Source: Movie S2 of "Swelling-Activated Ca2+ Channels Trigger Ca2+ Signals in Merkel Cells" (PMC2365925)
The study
The authors isolate Merkel cells, epidermal cells of touch receptors, from the skin of postnatal day 3-6 Math1/nGFP mice by fluorescence-activated cell sorting. They culture them for about two days and ask whether they react directly to a change in cell shape, imposed by changing the osmolality of the bath. Some keratinocytes remain in the cultures.

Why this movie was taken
Living cells loaded with the calcium dye fura-2 were imaged while a 20% hypotonic solution (232 mmol/kg, against 290 for the normal bath) was perfused. It is a single panel. Colour is the fura-2 ratio F340/F380, which rises with cytoplasmic free calcium; no colour bar is printed, but violet should be the low end and yellow to red the high end. The caption identifies a cluster of keratinocytes at the right; the other cells are Merkel cells. Frames are 2 s apart (36 frames). There is no printed clock or scale bar, and the frame at which the solution changes is not marked.

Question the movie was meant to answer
Does cytoplasmic calcium change during hypotonic perfusion, and if so in which cells, when and where within them?

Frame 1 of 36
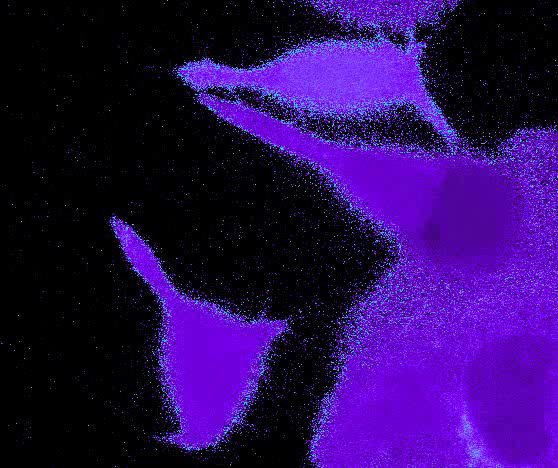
The Merkel cells are at rest, holding free calcium low: the ratio sits near the bottom of its range throughout their bodies and processes, with no local hot spot. In skin these epidermal cells contact the endings of slowly adapting touch afferents. Other work shows that they carry voltage-gated calcium channels and presynaptic-type release machinery, so a calcium rise could couple a stimulus to secretion. Pumps and exchangers normally keep cytoplasmic calcium thousands of times below the bath level, so even brief channel opening or release from the endoplasmic reticulum should register.

Here the nerve is absent, so any response must arise in the skin cells. Hypotonic medium will draw water in, swell the cells and load the membrane and cortex, testing whether deformation alone raises calcium.

One Merkel cell stands apart with a single tapering process. Another extends a long process from a body abutting the broad keratinocyte cluster, and a spindle-shaped neighbour sends a thin process toward that cluster. The spindle cell has a slightly higher ratio, perhaps reflecting higher resting calcium. The keratinocytes are also low, and provide an internal comparison. Speckled high values along cell margins are probably ratio noise where dye is sparse, not submembrane calcium.

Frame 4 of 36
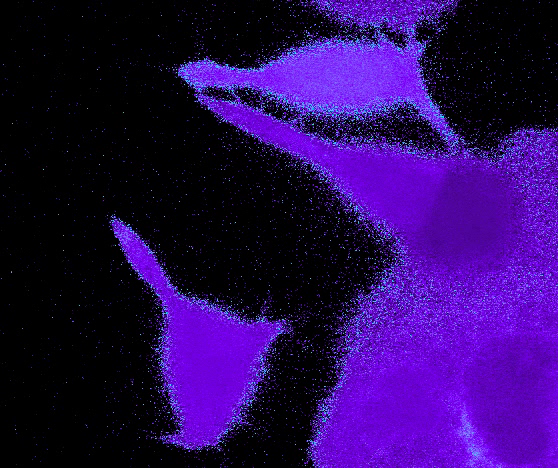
The cells are still holding calcium at rest. Over these 6 s neither the Merkel cells nor the keratinocytes show a sustained rise in the fura-2 ratio, and no hot spot appears in a body or process. Influx and leak therefore remain balanced by extrusion and uptake into stores. Cell outlines are also steady, so there is no visible swelling. Either the hypotonic solution has not yet reached the cells, or too little water has entered to load the membrane; the movie cannot separate these.

The spindle-shaped Merkel cell keeps its slightly higher ratio in every frame, so this is a stable difference between cells, not the start of a response. The rounded region where the long-process cell meets the keratinocytes likewise stays lowest. It may be that cell's thick, nucleus-containing part or a separate cell; a second low oval lies inside the keratinocyte cluster, so a keratinocyte's nuclear region is another possibility. Its lower ratio therefore need not mean a calcium gradient within one cytoplasm.

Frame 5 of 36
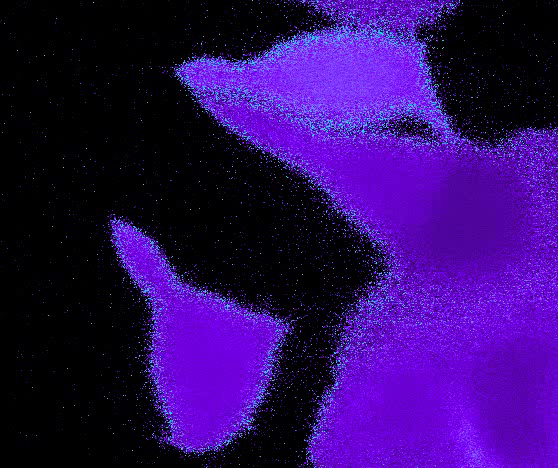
The cells still hold calcium at rest. In the 2 s since the last frame, no Merkel cell or keratinocyte has raised its fura-2 ratio, and the spindle-shaped cell keeps its slightly higher level.

What changes is the apparent girth of the Merkel cells. The isolated cell and its process look thicker, and the gap between the spindle cell and its long-process neighbour has nearly closed. Swelling is the tempting reading, but water entry is probably not the main cause. At full osmotic equilibrium, a 20% drop in osmolality should add at most about a quarter to cell volume, far less than the process appears to gain in width. The fine spikes on the isolated cell and the seam between keratinocytes also soften at the same moment, as expected from a focus shift, perhaps caused by a change in flow. Some real swelling could be hidden beneath it. Either way, calcium has not yet responded, and the new speckle between the two cells is low-dye noise.

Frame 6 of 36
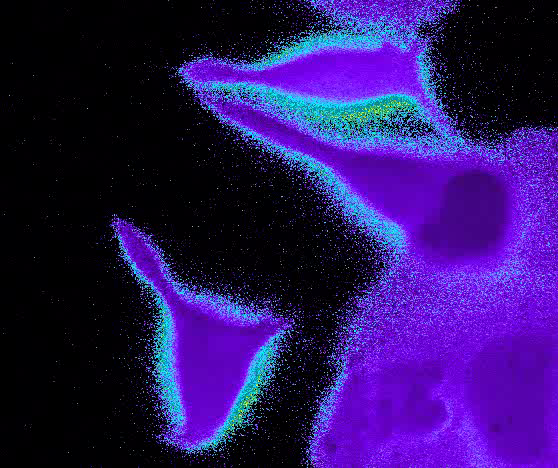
The cells have probably not yet raised calcium, although this frame tempts one to say they have. A high-ratio rim now borders all three Merkel cells in full view, as one might expect from calcium entering through stretch-opened channels. Yet the rim fills the band the cells seemed to gain in frame 5, outside their now slender bodies, and is strongest in the gap between the spindle cell and its neighbour, where there should be little cytoplasm. Calcium entering the thin processes should also reach their cores within 2 s, but every core instead dips below rest at once.

Fura-2's two excitation images are usually taken in sequence; refocusing between them, with the 340 nm image still blurred, would explain both rim and dip. The thin outlines' return supports a focus shift over lasting swelling in frame 5. The rounded region's dip is therefore not evidence of calcium being cleared there. A small submembrane rise could still be hidden; a real one should spread inward in the next frames.

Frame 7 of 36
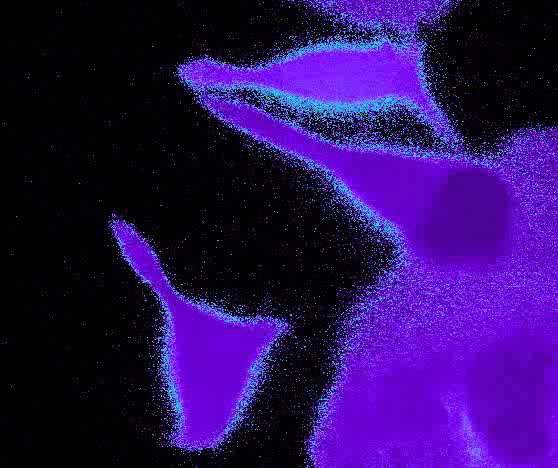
The Merkel cells have not mounted a sustained calcium response: the high-ratio rim of frame 6 has largely collapsed within 2 s instead of spreading inward. Calcium entering all along the membrane should have diffused across the thin processes and left their cores clearly raised, yet the cores of all three cells have only partly recovered from their dip and still lie slightly below resting level. The gap between the spindle cell and its neighbour has emptied again, and the keratinocyte seam has reappeared, so this favours a brief focus mismatch over a submembrane calcium wave. A thin rim persists, and a very small, rapidly buffered influx cannot be excluded.

The processes are again slender, so any osmotic swelling is still too slight to see. The spindle-shaped Merkel cell looks a little higher than in frame 6, but it is only losing the same dip and started with the highest ratio. Only a climb past its starting level would make this the start of a response. The keratinocytes stay low.

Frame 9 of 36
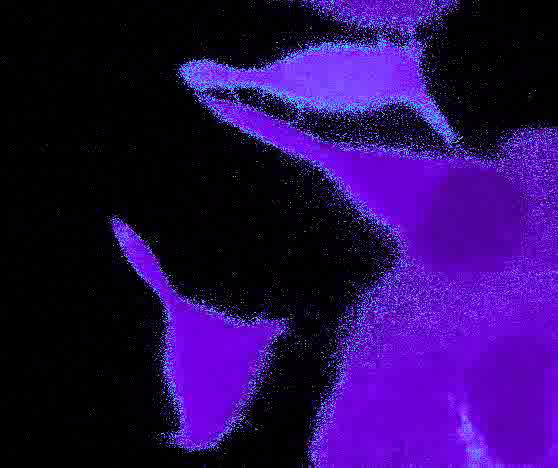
The spindle-shaped Merkel cell is probably just beginning a calcium response. At frame 8 its body had only returned to the level it held before the focus shift; in this frame its blunt end and the thin process reaching toward the keratinocytes pass that level, while the body is barely above it. The excess over rest is therefore at most one frame old and starts at the cell's ends. The focus-related rim has meanwhile gone, so that artefact no longer explains it well.

The tip of the long-process cell has also edged above rest, too faintly to be sure. The rest of that cell, the isolated cell's body and the keratinocytes are simply back at their resting levels, which looks like optical recovery rather than calcium entry.

If water entry has begun to load the membrane, influx would show early in thin processes, where much membrane encloses little cytoplasm, though sparse dye there also adds noise. Release from stores could produce the same rise. No swelling is visible, and one cell leading could reflect greater sensitivity or spontaneous activity.

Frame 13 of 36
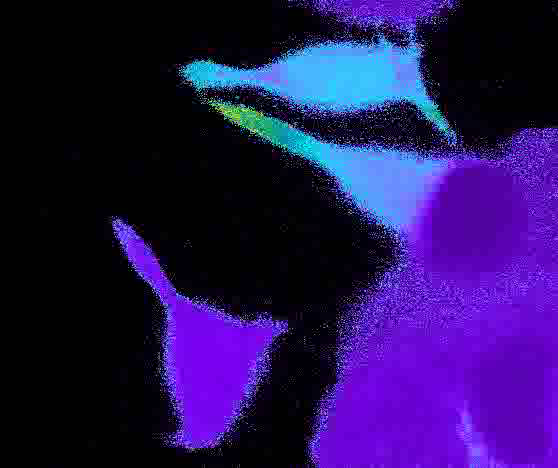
Two Merkel cells are now raising cytoplasmic calcium, confirming the onset suspected in frame 9. In the long-process cell, the rise is clear at the process tip within 2 s, then extends toward the body, which is clearly raised by 6–8 s. The tip keeps climbing and stays highest, which suggests a continuing source there, such as channel influx or local store release. Calcium may spread from it, or the body's larger volume may simply fill more slowly. The spindle cell instead climbs throughout, fastest over the last 4 s, with its ends slightly ahead.

The isolated Merkel cell stays close to rest despite its thin process, creeping up only faintly, so shape alone does not set responsiveness; later solution arrival or lower sensitivity could explain it. The keratinocytes do not rise, even beside the responding cell. The rounded region stays low behind a sharp border, so it probably belongs to a separate cell, since calcium normally enters a nucleus quickly. No swelling is resolved.

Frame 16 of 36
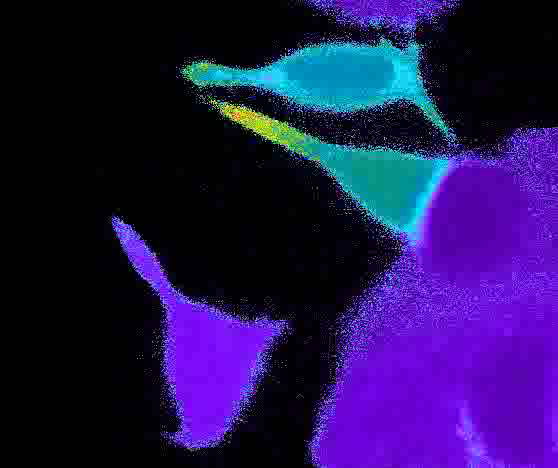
Both responding Merkel cells are still gaining cytoplasmic calcium, so entry or release continues to outpace clearance. The long-process cell is faster: its body began below the spindle cell's, drew level within 2 s and is now higher. Its tip remains highest, and the high zone has lengthened toward the body. Yet the body rises at every step and almost uniformly, and it has already passed the base of the process that joins it, which calcium arriving only by diffusion from the tip should not allow. Influx or store release within the body probably contributes, weakening frame 13's idea of simple spread from the tip; background light at the thin base could exaggerate the difference.

In the spindle cell, the blunt end climbs ahead while the neck behind it stays lower than both end and body, suggesting separate local sources. Its body is highest in an oval centre, probably the thick nuclear region, where dim margins dilute the ratio less.

The isolated cell has edged up, most visibly in its process, while the keratinocytes have not; this may be a delayed onset, but it is still too small to be sure.

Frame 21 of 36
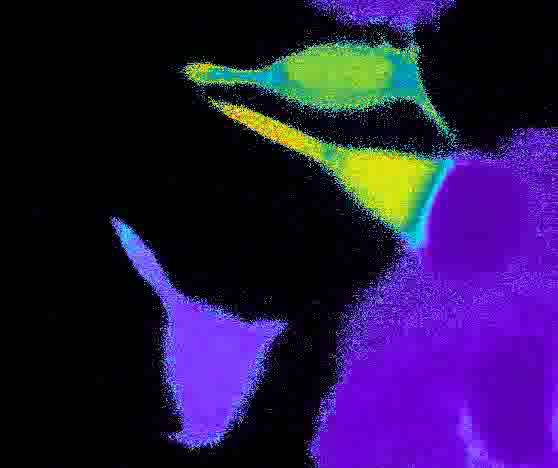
All three Merkel cells in full view are now raising cytoplasmic calcium. The isolated cell, doubtful at frame 16, climbs gradually over these 10 s, with its process tip ahead of the body, while the keratinocytes stay low. A shared optical drift would not spare them, so this is probably a true, slower response.

In the long-process cell, the body rises at every step and has nearly caught up with the process, now high along most of its length. A lower junction separates the two. Simple diffusion from the tip should not leave such a dip, so the body probably has its own influx or store release, although background light could exaggerate the dip. In the spindle cell, the central oval pulls ahead while the flanks rise less, consistent with the thick nuclear region, where background dilutes the ratio less.

Neither strong responder shows net recovery, so calcium supply still exceeds clearance. No swelling is resolved. A partly visible cell above the spindle cell, presumably Merkel, stays low, so responsiveness may not be uniform.

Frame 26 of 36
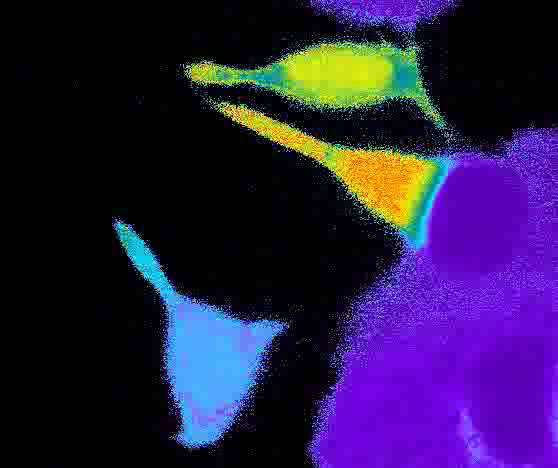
The isolated Merkel cell has now joined the calcium response beyond doubt. Its process rises first and its body follows at every step, faster over the last 4–6 s, so its earlier quiet was a delay rather than an inability to respond. It touches no other cell in view, so contact is not required, although a released messenger such as ATP could still link the cells.

In the long-process cell, the body keeps gaining calcium while the process peaks 2–4 s after frame 21 and then eases unevenly toward its tip, so the body now exceeds it along its whole length. Diffusion from the process cannot raise a body that is already higher, which strengthens the case for influx or store release within the body. In the process, extrusion has probably caught up with supply, helped by its large membrane area per volume, though dim-signal background could lower its ratio.

The spindle cell's body climbs more slowly, while its blunt end has nearly plateaued. The keratinocytes and the partly visible upper cell stay low, so the response remains cell-selective. The rounded region beside the long-process cell creeps up, but only to about the level of the low oval in the keratinocyte cluster; a small real rise and stray light from its neighbour cannot be separated. No swelling is resolved.

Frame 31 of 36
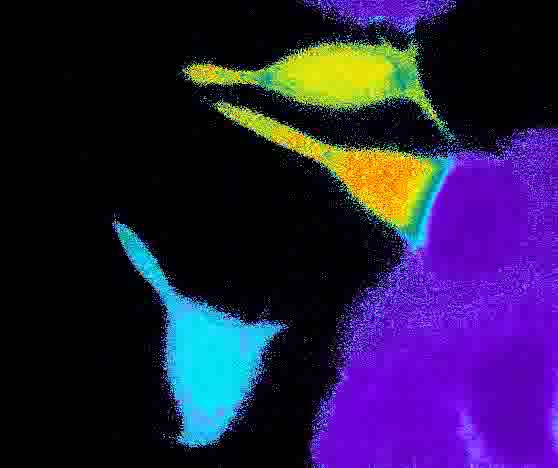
The three Merkel cells are now in different phases of the calcium response. In the long-process cell, supply and clearance look balanced in the body, whose ratio stays level for these 10 s, while the process declines unevenly, most toward its tip. The region that rose first is thus the first to fall. A thin process has much membrane for little cytoplasm, so both influx and extrusion should act fastest there; weakening influx or stronger pumping would fit. The process is still far above rest, so the tip source suggested at frame 13 may have weakened without stopping, and dim-signal background could exaggerate the decline.

The spindle cell's body still creeps upward, and its neck fills in toward the blunt end. The isolated cell's body rises quickly for about 6 s, then slows, nearly matching its process, which stays slightly ahead at the tip.

Such staggered timing under one bath suggests cell-by-cell control, unless the solution reached the cells at different times. The keratinocytes and upper cell remain low, and no swelling is resolved.

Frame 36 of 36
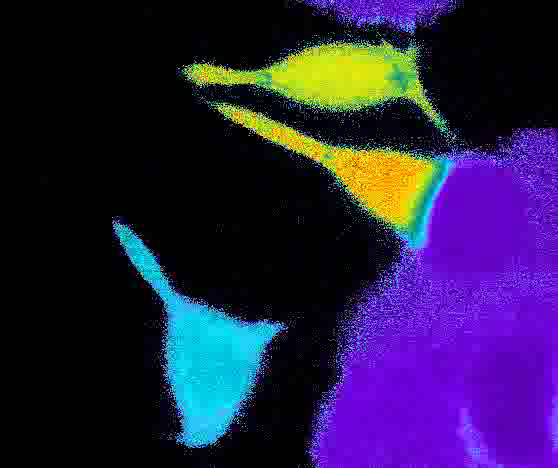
The two early-responding Merkel cells have passed their peak but remain in an elevated calcium state. In the long-process cell, the body stays level for a further 2 s and then declines slightly but steadily over the last 8 s; the spindle cell's body eases in parallel, as does its blunt end, while its lower neck and opposite junction fill in. Clearance therefore slightly exceeds supply in both bodies, and calcium mixing between compartments would explain the filling. The long process has stopped declining and holds, apart from small fluctuations, still well above rest, so calcium supply there continues. The isolated cell's body still gains slowly and has caught up with most of its process, leaving only the tip slightly ahead.

The keratinocytes and upper cell stay low, so the response is selective for Merkel cells but perhaps not universal among them. The rounded region has crept up to nearly the keratinocyte level, far below its responding neighbour. No swelling is resolved and no cell returns to rest. Stretch-activated influx, possibly amplified by voltage-gated channels or stores, is plausible; calcium-free bath and isotonic-flow controls would be needed to test it.

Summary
Merkel cells, isolated here from their nerve, normally keep cytoplasmic calcium low by balancing leak against extrusion and storage. Until about 14 s, neither they nor the keratinocytes raise it persistently; the rim at 10 s is probably a focus artefact. The spindle cell begins to rise at about 16 s, at its ends first. By 18 s the process of the long-process cell is clearly responding, and by 22–24 s so is its body. The isolated cell follows gradually, doubtfully at 30 s and clearly by 40-50 s. The long process peaks at about 42–44 s, declines unevenly and then holds. Its body levels at about 50 s and, like the spindle cell's, eases slightly after about 62 s. At 70 s all three cells remain elevated, the long-process cell most and the isolated cell least, while the keratinocytes stay near their starting level.

Hypotonic water entry probably loads the membrane and cortex, opening calcium-permeable channels. Other work credits Merkel cells with voltage-activated calcium channels and internal stores that could amplify this (PMC10800296). The movie shows neither the swelling nor the calcium source. In the companion movie of another Merkel cell under the same perfusion, surface beads spread by only about 3% across the cell's width, a change too small to expect to see here.

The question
Yes: calcium rises during the recording in all three fully visible Merkel cells, but not detectably in the keratinocytes. Frames 9-13 show the early onsets, frames 16-26 the delayed isolated cell, and frames 31-36 the sustained elevation. The rise leads in the long-process cell's process, more weakly in the isolated cell's process and the spindle cell's ends, then involves whole bodies.

The movie answers "which cells" and "where" fairly clearly. "When" is only partly answered, because the solution change is unmarked and delay from perfusion cannot be measured. Cause is also only partly supported: one field, with no isotonic-flow control or washout, cannot exclude flow or spontaneous activity.

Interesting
First, the processes may be the most responsive compartment. The long process clearly leads by frames 10-13, but its high membrane-to-volume ratio could suffice without extra channels. I am fairly confident of the lead, not of its cause. Local hypotonic puffs onto process or body, with faster imaging, would test this.

Second, the bodies may have their own calcium source. The long-process body passes the base of its process by frames 15-16 and the whole process by frame 26, and a lower junction persists between them, none of it expected from simple spread from the tip. Confidence is moderate, because background could exaggerate the junction. Calcium-free bath, thapsigargin and voltage-gated channel blockers would separate influx from store release.

Third, responsiveness differs among Merkel cells. The isolated cell lags by many seconds, and the partly visible upper cell, presumably Merkel, stays low. The delay is clear; the non-response is uncertain. The rounded region beside the long-process cell creeps up from the lowest ratio to nearly the keratinocyte level, which could be a small real rise or stray light. Solution arrival, subtype or paracrine ATP could explain the differences. Nuclear GFP would confirm identity, a tracer dye would time the solution, and repeated stimuli with apyrase would test sensitivity and signalling.

